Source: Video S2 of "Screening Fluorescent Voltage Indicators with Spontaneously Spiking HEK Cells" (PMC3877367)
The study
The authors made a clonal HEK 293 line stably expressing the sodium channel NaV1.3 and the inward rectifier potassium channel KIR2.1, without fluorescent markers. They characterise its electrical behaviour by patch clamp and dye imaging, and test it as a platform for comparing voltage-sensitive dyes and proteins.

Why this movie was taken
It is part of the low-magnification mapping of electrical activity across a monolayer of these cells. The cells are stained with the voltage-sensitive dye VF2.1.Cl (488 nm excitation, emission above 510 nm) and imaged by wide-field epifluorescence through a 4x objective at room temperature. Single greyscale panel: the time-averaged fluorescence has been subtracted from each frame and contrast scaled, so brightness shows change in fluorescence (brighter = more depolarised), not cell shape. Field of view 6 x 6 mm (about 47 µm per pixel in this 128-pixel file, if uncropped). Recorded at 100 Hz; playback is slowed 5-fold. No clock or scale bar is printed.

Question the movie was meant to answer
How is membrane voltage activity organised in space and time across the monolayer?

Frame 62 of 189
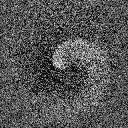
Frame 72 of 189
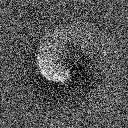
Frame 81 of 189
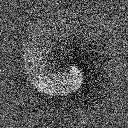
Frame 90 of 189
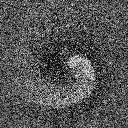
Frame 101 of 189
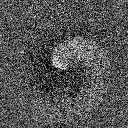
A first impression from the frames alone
The tip advances by hold and release twice per lap, at the same place and phase. Seen: the tip's inner edge stays almost still for tens of milliseconds beside dark, repolarised-looking cells (about frames 62-71, 85-93, 101-109 and later laps), while the outer fronts keep moving at about 7 mm/s. The held cells then fire at nearly normal speed. Just above the pivot, cells about 0.2 mm apart fire almost 0.1 s apart. Inference: a short line of functional or structural block could cause this, but a steadily turning wave also gives large delays across its core. The movie does not separate incomplete NaV1.3 recovery from too little current at a curved edge.

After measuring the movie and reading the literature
Spiral wave pivots on a short blocked line
In all four complete laps that could be timed separately, the rotating electrical wave in this sheet of engineered cells failed to cross a short line at its pivot, so that cells 0.2 mm apart on either side fired about 0.12 seconds apart.

This movie shows a spiral of depolarisation turning at 2.59 Hz in a sheet of excitable HEK cells. The first reader thought the tip moves by hold and release twice per lap, and warned that any turning wave gives large delays across its centre.

What is missing comes first. Whether the block is functional or structural needs paired stimuli or a coupling blocker, which the movie cannot give. Two parts of the observation also failed. A rigid spiral with the same noise has a tip as uneven as the real one, and the second hold, below the pivot, is mostly slow graded conduction, within the rigid null in every single lap at row 72.

The first hold is real. Just above the pivot, cells 0.19 mm apart fire 119-125 ms apart in 4 of 4 laps, against at most 113 ms in 20 single-lap controls with mean 68. In the lap average the jump between neighbouring pixels is 90-130 ms against at most 32-76 in the control at the same rows. The held side fires almost together, 0.14 mm within 3 ms, so the wave does not creep across. It probably arrives round the upper end (inference).

Near the core the angular advance also has two lobes per lap: 0.20 rad at 0.19 mm, four times the control's maximum. At 4-6 pixels this holds in 4 of 4 single laps; at 8 and 10 pixels in only 2 and 1 of 4. The size falls roughly as the inverse square of radius, as a short slit would give.

The simplest account is a linear core: a line of block about 0.35 mm long. The 2 other movies with a spiral agree against their own rigid controls. S4 has the distortion in 5 of 5 laps. In S3, sites 93 µm apart fire 0.35-0.48 of a cycle apart at all 10 places along 0.22 mm. S3's handedness and period in frames differ from this movie.

The paper says spiral centres showed no morphological defect and does not describe core shape. In S3 I find the stain along the line 8% dimmer than its surroundings, lower than all 110 shifted copies of the line. The line finder may favour dim pixels, but this keeps a local coupling weakness open.

Lines of block at spiral cores are established in heart-cell monolayers and theory. The nearest study, in HL1-6 cells, found fixed thin lines at 2.7 Hz. What is left as new is the cell type and the small size, in three movies of one paper.

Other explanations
1. Rigid rotation about a point, blurred by pixels and noise (about 7%). For: it gives 40-90 ms delays, tip speeds as uneven as the real ones, and matches the lower crossing in single laps. Against: it misses the upper step and the distortion at r=4-6 px in 4 of 4 laps.
2. Anisotropic conduction over the whole sheet (about 4%). For: it would give two lobes per lap, and steepest-rise timing leaves a small two-lobed term of opposite phase at r=14 px (0.048 against null 0.018). Against: the phase is opposite and the main term falls from 0.20 to 0.02 rad by r=14.
3. Core drift smeared by averaging, or a display artefact (about 2%). For: the paper says centres drift. Against: the pivot moves at most 1 px, single laps show the same delay, no frames repeat.
4. Within the line-core reading, structural or coupling weakness and not purely functional block (about 45%). For: place and direction are fixed over five laps; in S3 the stain along the line, after background correction, is 0.919 of local mean, below all 110 shifted copies of the line (mean 1.019, SD 0.040). Against: the authors saw no defect, I see no obvious gap in S3, and line detection may favour dim pixels, so the stain result may be biased.

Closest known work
Nearest: PMC6004038 (opened). HL1-6 heart-derived monolayers at 100 frames/s: 27 re-entries whose cores are thin lines or groups of cells with conduction block, stable around a fixed core, 2.7 Hz, mean perimeter 1.5 mm. Same: a fixed line with neighbours firing far apart in time, at nearly the same rate. Different: cardiac-type cells, mainly calcium dye. Left as new: a line core in a HEK line with two added channels, seen with voltage dye, perimeter roughly 0.7 mm (inferred).
PMC9275727 (opened): human atrial monolayers, voltage mapping, phase defect lines of 4.01 mm that precess quickly; in linear-core models direction changes slowly. Same phenomenon, 10 times longer.
PMC8494009 (opened): theory and rabbit hearts equating linear rotor cores with lines of block.
PMC5071848 (opened by keyword): engineered excitable HEK cells and fibroblasts; no core analysis in the passages found.
PMC10771480, PMC12223188, PMC13710161 (search openings only): excitable HEK cells and electroporation.

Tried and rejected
- Tip speed from threshold and derivative crossings: real variation inside the null, path depends on threshold; not used.
- Overall angular speed from principal components: dominated by noise.
- Delay across the core against simple geometry: misleading, replaced by matched-noise nulls.
- A true second hold below the pivot: not supported in single laps.
- Single-lap distortion at r=8-10 px: within the null in 2 and 3 of 4 laps; only r=4-6 is claimed per lap.
- S4 beyond r=6 (4x-binned pixels): the one-lobed term grows for a common centre, and a colliding plane wave is nearby; not used.
- Stain dip along the S3 line: present after background correction, possibly biased by line detection. S3 also has horizontal bands and repeated frames that look like compression artefacts.
- Could not be run: paired-stimulus recovery and partial gap junction block (need new experiments). Not done: a simulation of an even sheet with these channels.

